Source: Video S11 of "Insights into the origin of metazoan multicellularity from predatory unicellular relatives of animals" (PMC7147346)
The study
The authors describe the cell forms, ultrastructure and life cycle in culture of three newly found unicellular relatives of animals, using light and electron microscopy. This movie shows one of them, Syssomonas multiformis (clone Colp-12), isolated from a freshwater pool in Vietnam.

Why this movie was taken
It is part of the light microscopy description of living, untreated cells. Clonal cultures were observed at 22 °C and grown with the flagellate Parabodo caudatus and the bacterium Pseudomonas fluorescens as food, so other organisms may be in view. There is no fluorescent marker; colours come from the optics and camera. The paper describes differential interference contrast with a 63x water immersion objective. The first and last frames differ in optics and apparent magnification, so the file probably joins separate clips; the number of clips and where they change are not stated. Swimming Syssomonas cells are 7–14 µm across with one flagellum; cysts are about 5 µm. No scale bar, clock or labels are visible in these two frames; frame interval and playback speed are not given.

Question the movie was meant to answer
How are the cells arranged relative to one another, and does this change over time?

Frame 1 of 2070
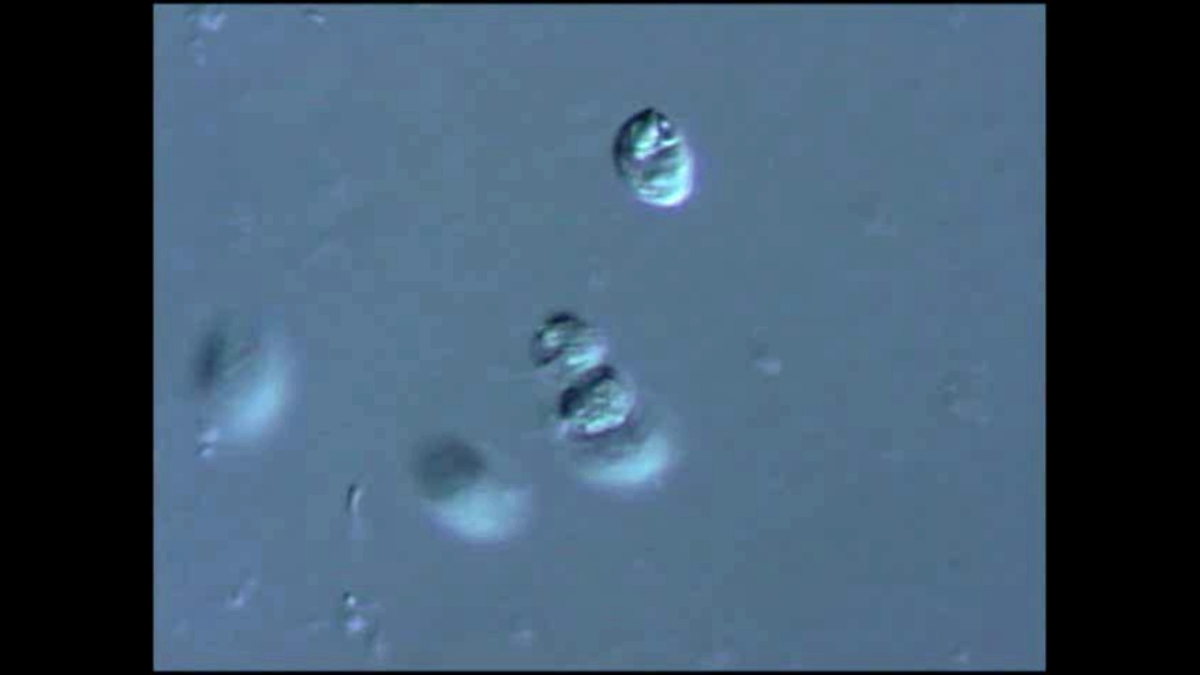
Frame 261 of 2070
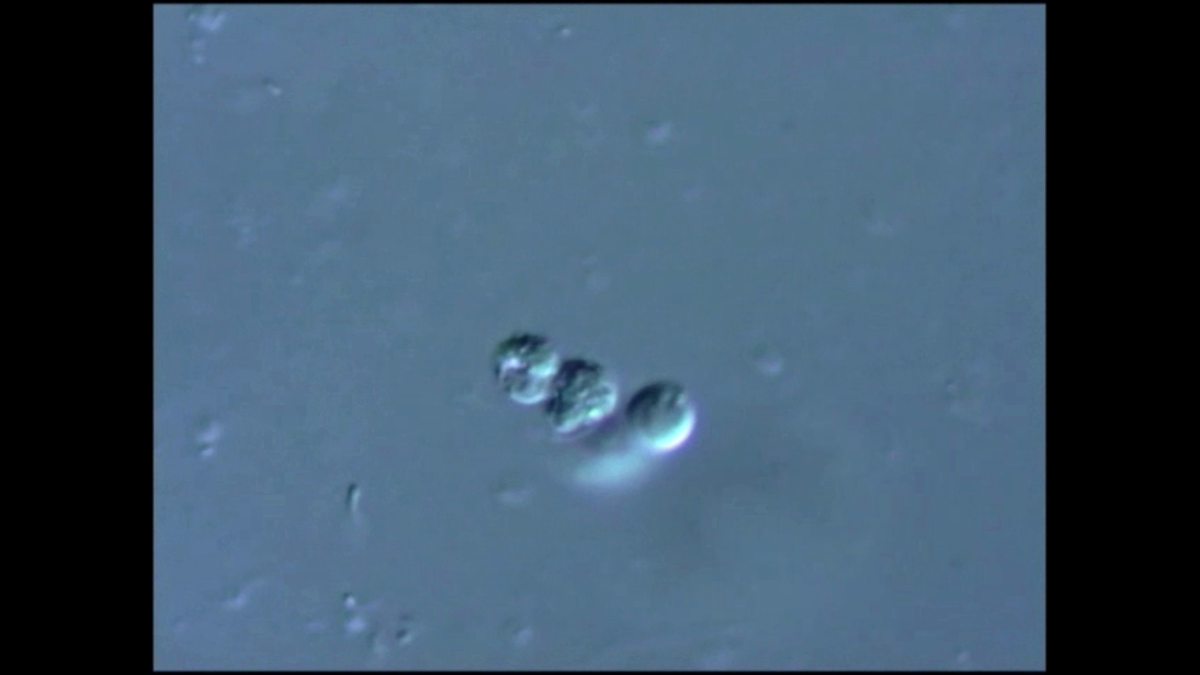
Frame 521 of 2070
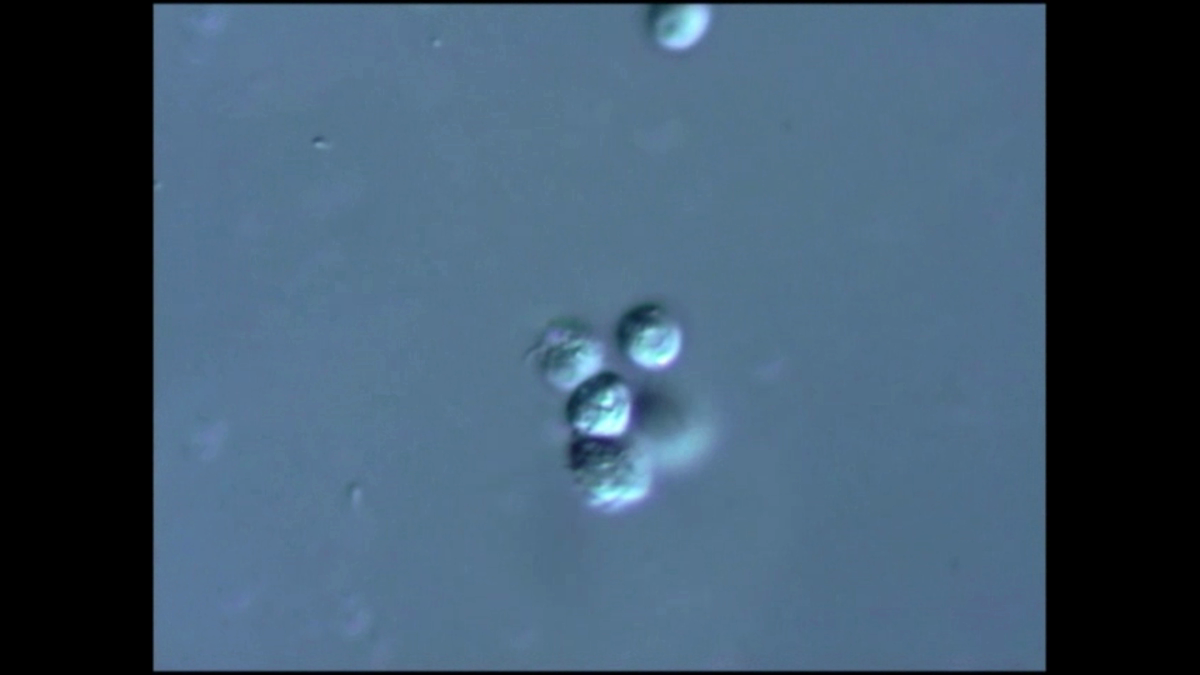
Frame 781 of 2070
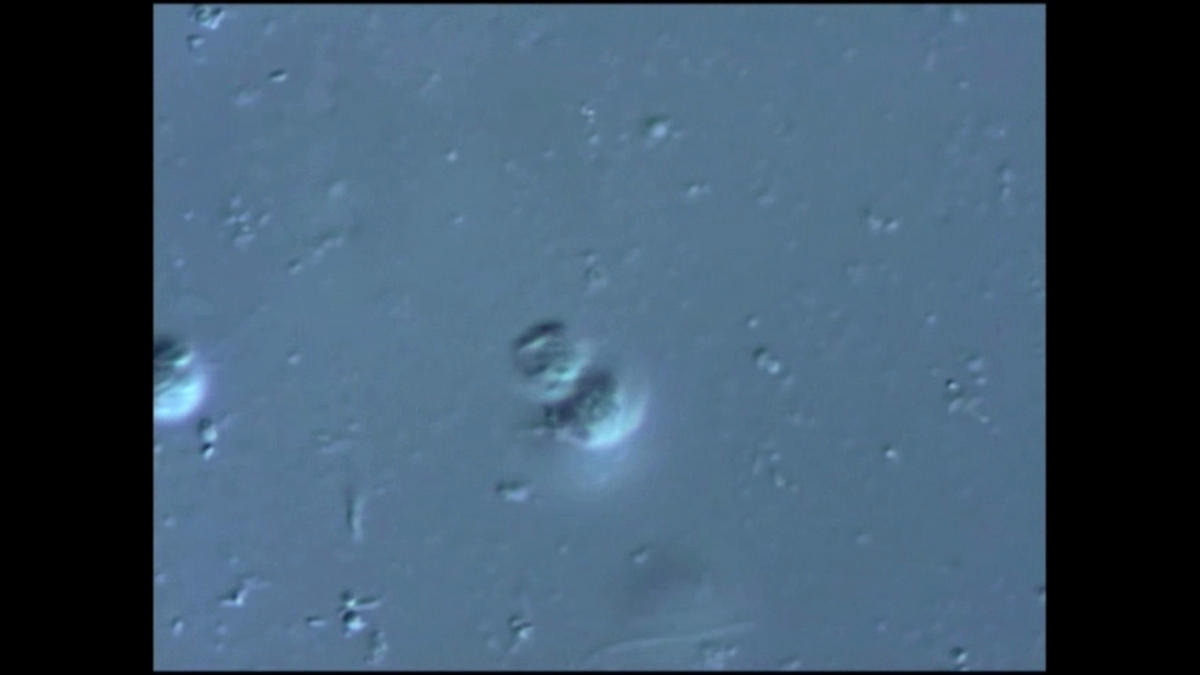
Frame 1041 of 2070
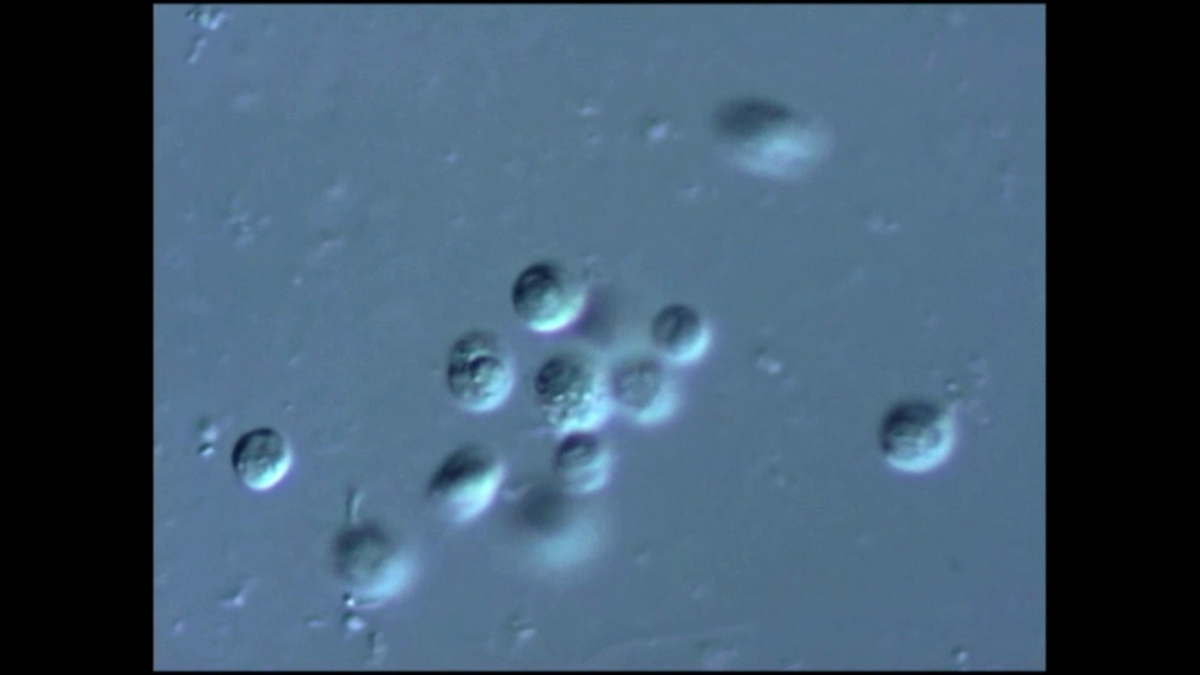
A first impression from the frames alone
One cell acts as a lasting anchor while all its partners are exchanged. Seen: the granular middle cell stays over nearly the same debris throughout. Its third-place neighbour is lost between 709 and 768, a smaller cell holds that place by 827, and the first cell separates between 1004 and 1041. Clumped material lies at the middle cell's base at 768, 781 and 945. Inference: this cell may be in a sticky, substrate-attached state that seeds groups, so a group could outlast its members. Identity through blurred frames is probable, not certain.

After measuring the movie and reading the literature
One cell stays put while its partners change
In one loose cluster of single-celled relatives of animals, one grainy cell stays over the same spot through the first clip while both of its original neighbours leave and two smaller cells take up places beside it, but the movie cannot tell whether that cell holds the group together or merely sits on a sticky or food-rich spot.

Whether the middle cell causes the group to hold together is untested: the movie shows one group, already formed at its first frame, and none of the five other movies opened gives a second anchor cell.

Syssomonas multiformis is a swimming predator related to animals. Its cells sometimes clump loosely near the bottom of the dish. The first reader noticed that one grainy cell in such a clump seemed to outlast its companions.

That observation holds for this one cell. The first clip has no cut before frame 1305 and its background does not drift. The middle cell stays within about 4.7 um of its starting point, roughly half its diameter, and ends about 0.5 um from it. Near frames 1253-1285 it is pulled some 4 um and comes back. Overlays through the blurred stretches show no swap. Both neighbours present at frame 1 leave: the third cell between 725 and 729, the first at about 1013-1025. A side cell docks from about 241-321 and is gone by 561. A smaller cell is in place by 809. Two things count against a simple anchor story. The two late small cells also stay to the end and pivot with the middle cell. And the tracker is weak: started on the first cell it slid onto static structure and missed its departure, so identity rests on overlays and circle fits, one window of which fitted poorly.

Clumped material and a thin streak lie beside the cell's base when focus drops to the substrate, up to about frame 1053. That fits a cell stuck to the bottom, and the paper says these cells attach temporarily. No stalk or pseudopod is resolved. The spot itself may be the attraction: in Pigoraptor, another genus in the paper, cells crowd around dead prey and in another movie leave until only a filament remains. The middle cell might also be rounded prey, though it does not shrink overall.

Of the Syssomonas movies opened, one group floats freely and the attached and feeding cells are not in groups. In the second clip individuals cannot be followed.

The paper already reports temporary aggregates, attraction of passing cells and attached cells, pictures similar groups, and draws attachment and aggregation as separate branches. A lasting member was not described in what I read, nor found in a limited search. This is a single, modest extension of a known behaviour.

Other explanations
1) The attraction is the spot (clumped bacteria, debris or residue), not the cell. About 0.22. For: the clump is there from at least frame 205; in Pigoraptor S16 cells leave until only a branched filament remains; in S10 a Syssomonas works at bacterial clumps. Against: partners touch the cell, and the late small cells pivot with it.
2) The middle cell is rounded prey (Parabodo) or a dying cell at a joint-feeding site. About 0.17. For: the paper says many cells are attracted to one prey cell and that heated prey become round and immobile; Fig. S1D looks similar; the cell is persistently granular. Against: no overall shrinkage, no visible sucking neck as in Fig. S1A-C, and the authors label the movie aggregation.
3) The middle cell was swapped during blur, or splice artefact. About 0.03; none seen at every-fourth-frame sampling.
4) The small late neighbours are division products. About 0.03; the first comes into place as a separate blurred cell, but the origin of the second was not followed.

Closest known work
Nearest, opened: PMC7147346 (source) - same clip, loose reversible groups, attraction, temporarily attached cells. Left as new: only that, in one group, one member keeps its place while both original neighbours leave. PMC13366479 (passages opened): Ministeria vibrans aggregation; my search words returned no passage on a founder or attached cell holding a group. Not opened, abstracts only: PMC3870316 (Capsaspora aggregation), whether single members are tracked is unknown; PMC6322860 (S. rosetta clumping mutants), clumps from a genetic defect.

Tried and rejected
Template tracking as proof of identity: controls slid onto static structure, so overlays and circle fits were used instead. A splice or jump: rejected. Prey being sucked empty: no overall shrinkage. Second clip as a repeat: a clump stays with visitors, but single cells cannot be followed. Attached versus free residence times: not possible with one anchor. The last literature search (choanoflagellate clonal-aggregative groups) did not run because the call limit was reached, and no further test could be run after the check of this report.

